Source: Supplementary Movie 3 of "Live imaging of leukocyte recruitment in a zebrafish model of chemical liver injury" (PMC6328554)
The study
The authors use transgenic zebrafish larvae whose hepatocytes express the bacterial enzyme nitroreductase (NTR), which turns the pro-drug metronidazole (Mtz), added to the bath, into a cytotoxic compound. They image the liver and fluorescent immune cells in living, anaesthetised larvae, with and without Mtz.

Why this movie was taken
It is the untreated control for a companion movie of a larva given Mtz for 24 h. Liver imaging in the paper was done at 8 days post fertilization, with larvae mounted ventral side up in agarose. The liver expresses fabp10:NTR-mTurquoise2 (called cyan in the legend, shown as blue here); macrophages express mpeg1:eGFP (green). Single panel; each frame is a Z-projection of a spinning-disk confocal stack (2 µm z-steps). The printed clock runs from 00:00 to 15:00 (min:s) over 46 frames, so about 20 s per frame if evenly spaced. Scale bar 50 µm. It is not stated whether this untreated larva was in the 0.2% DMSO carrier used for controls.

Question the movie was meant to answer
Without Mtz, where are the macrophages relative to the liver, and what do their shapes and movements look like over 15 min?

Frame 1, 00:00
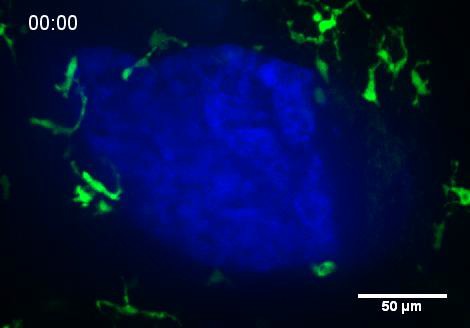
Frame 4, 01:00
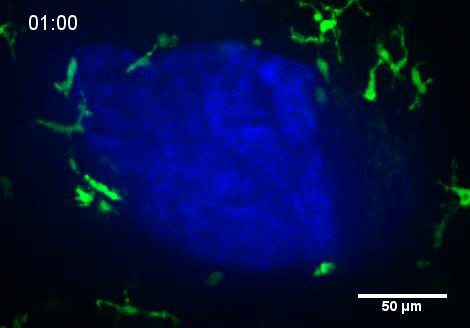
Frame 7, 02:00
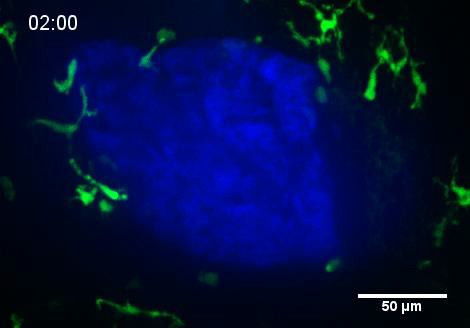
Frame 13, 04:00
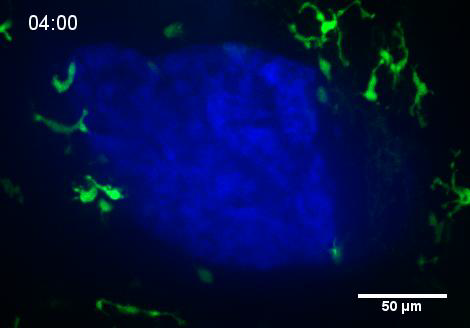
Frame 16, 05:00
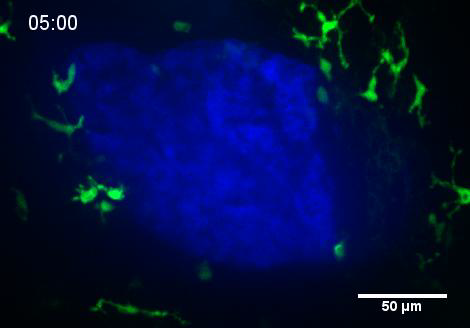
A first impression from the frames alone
A bright bridge between two macrophages breaks, and the same path is later re-occupied by a new arm and beaded threads. Frames: from 00:00 a thick neck joins the cone-shaped body to a bulb on the neighbouring macrophage. The neck thins and breaks at about 07:00-07:40. The cone cell then draws in its stump and rounds, while the bulb merges into the Y-shaped cell. From about 12:00 faint beaded filaments run along the old neck, and by 13:20-15:00 the Y-shaped cell has an arm ending close to where the bulb was. The notes do not describe this sequence. Inference: two cells may repeatedly meet along a fixed guide such as matrix, nerve or vessel, or a remnant of membrane may guide re-contact. One cell splitting into two pieces is also possible.

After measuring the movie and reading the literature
Immune-cell arms part and return along one line
In one uninjured fish larva, the arms of two neighbouring immune cells beside the liver pull apart and, about six minutes later, faint threads reappear along nearly the same curved line, although the cells may have stayed in touch elsewhere.

Three tests the claim needs cannot be made here: whether the arms touch or only overlap in depth, whether there are one or two cells, and whether anything in the tissue guides them. One test came out against the stronger story. While the neck is gone, the cone cell's foot and the Y cell's tail approach each other, and the signal between them rises to 16-28 grey levels in frames 28-38. So it is the neck that is lost; the cells may never have been wholly apart.

What is seen, in one pair in one larva, is clear. A bright neck joins a cone-shaped macrophage to a bulb on its Y-shaped neighbour until 07:00. Its dimmest point is always beside the bulb, and there it falls to background by 07:40. The stump withdraws at about 6 µm/min and the bulb sinks into the Y cell. The neck route stays at background until frame 41. From 12:20 a thread grows from the cone while the Y arm re-extends, and from 13:40 dim signal spans the route in four of the last five frames, but at its weakest it is only 14-18, close to the haze between unconnected cells.

These threads lie within 1.1 µm of the old line and repeat its bend; allowing for drift lowers the overall error but not the largest deviation. Vacated pixels around this pair are refilled far more often than never-visited ones (56-72% against 0-4% within 12 px). But 6% of alternative curves are as bright, so this is reuse of a narrow corridor, not proven retracing.

It does not generalise. Of four pairs that lose a link, two regain one by the threshold test and only this one on the same line; the left pair returns briefly and about 5 µm off on its lower part, and two pairs do not return. Refilling elsewhere is mixed. This speaks against a general fixed guide. The simplest reading is that near-stationary macrophages keep putting out sampling arms from favoured sites. One cell splitting is less likely, given the constriction at the bulb and growth from both ends, but is not excluded.

The source paper's macrophage text, Figs 3 and 6, supplement legends and Fig. S1 say nothing of this. The nearest opened paper describes non-migratory mouse serosal macrophages that extend and retract protrusions almost cyclically; zebrafish microglia do likewise. What is left as new is one pair's arms returning along one line. That is a modest, ordinary-looking example, worth a labelled 3D recording rather than a claim.

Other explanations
1. Fixed guide in tissue (matrix, nerve, vessel, cleft), about 20% as a contributor. For: the bend recurs where a straight chord differs by up to 3.8 px; the early neck shifts right by about 2 px while the oval cells shift 2.5-3 px. Against: 1 of 4 pairs reuses a line; the left pair's lower route is 8-10 px off; reuse elsewhere is mixed; alternative curves fit.
2. Membrane remnant guiding the return, about 10%. For: a dim stub (20-28 levels at arc 14-18) persists. Against: background beyond arc 20 px.
3. Cone cell still attached or close by its foot, making the return simply renewed protrusion in the only space between two near cells, about 45% as a contributor, compatible with the main reading. For: foot-tail link during the gap. Against: it does not by itself explain the matched bend.
4. One cell splitting, cytoplasmic bridge or nanotube, about 10%. For: bright neck at first, possible second link. Against: constriction at the bulb and two-ended regrowth. Not excluded.
5. Overlap at different depths without touching, about 15%. Untestable here; applies equally to the foot-tail approach.
6. Drift, focus or codec ghost, under 3%: drift 0-1.5 px between neck and late threads, mean green 12.8-13.7, empty frames between.

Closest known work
Nearest, PMC12193801 (opened, passages): resident macrophages of mouse serosa are non-migratory, entangled in collagen, and extend and retract protrusions almost cyclically. Same behaviour class. Different: mouse serosa; the passages read do not report arms of two neighbours returning along one line. What is left as new is that single-pair detail only.
PMC6855094 (opened, passages): zebrafish microglia with near-stationary bodies and constantly extending and retracting branches; no path reuse in passages read.
PMC6997949 (opened, passages): review; shape alone cannot identify nanotubes, cytonemes or bridges; opposed cytonemes can join end to end.
PMC6904306 (opened, passages): zebrafish liver macrophages patrol in control livers; no such sequence in passages read.
PMC6787037 (abstract): nanotube-like links of cultured macrophages. PMC6750930 (abstract): macrophage filopodia leave membrane particles.

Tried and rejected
My first reading, that the pair wholly separates for minutes and reconnects, was narrowed: the two-route test found a foot-tail approach during the gap. Full-circle rotation null swept over neighbours, uninformative. Unmasked path tracing detoured through the Y cell and was redone in a corridor. Fluorescence budget undecided. Liver registration jumped 2-4 px in y, so oval-cell template matching was used instead. The oval-cell pairs' bottleneck values (10-18) show that values below about 18 can arise from haze near background, so weak links, including the late neck route at 14-18, are not proof of contact. The first registration call failed and was rerun.

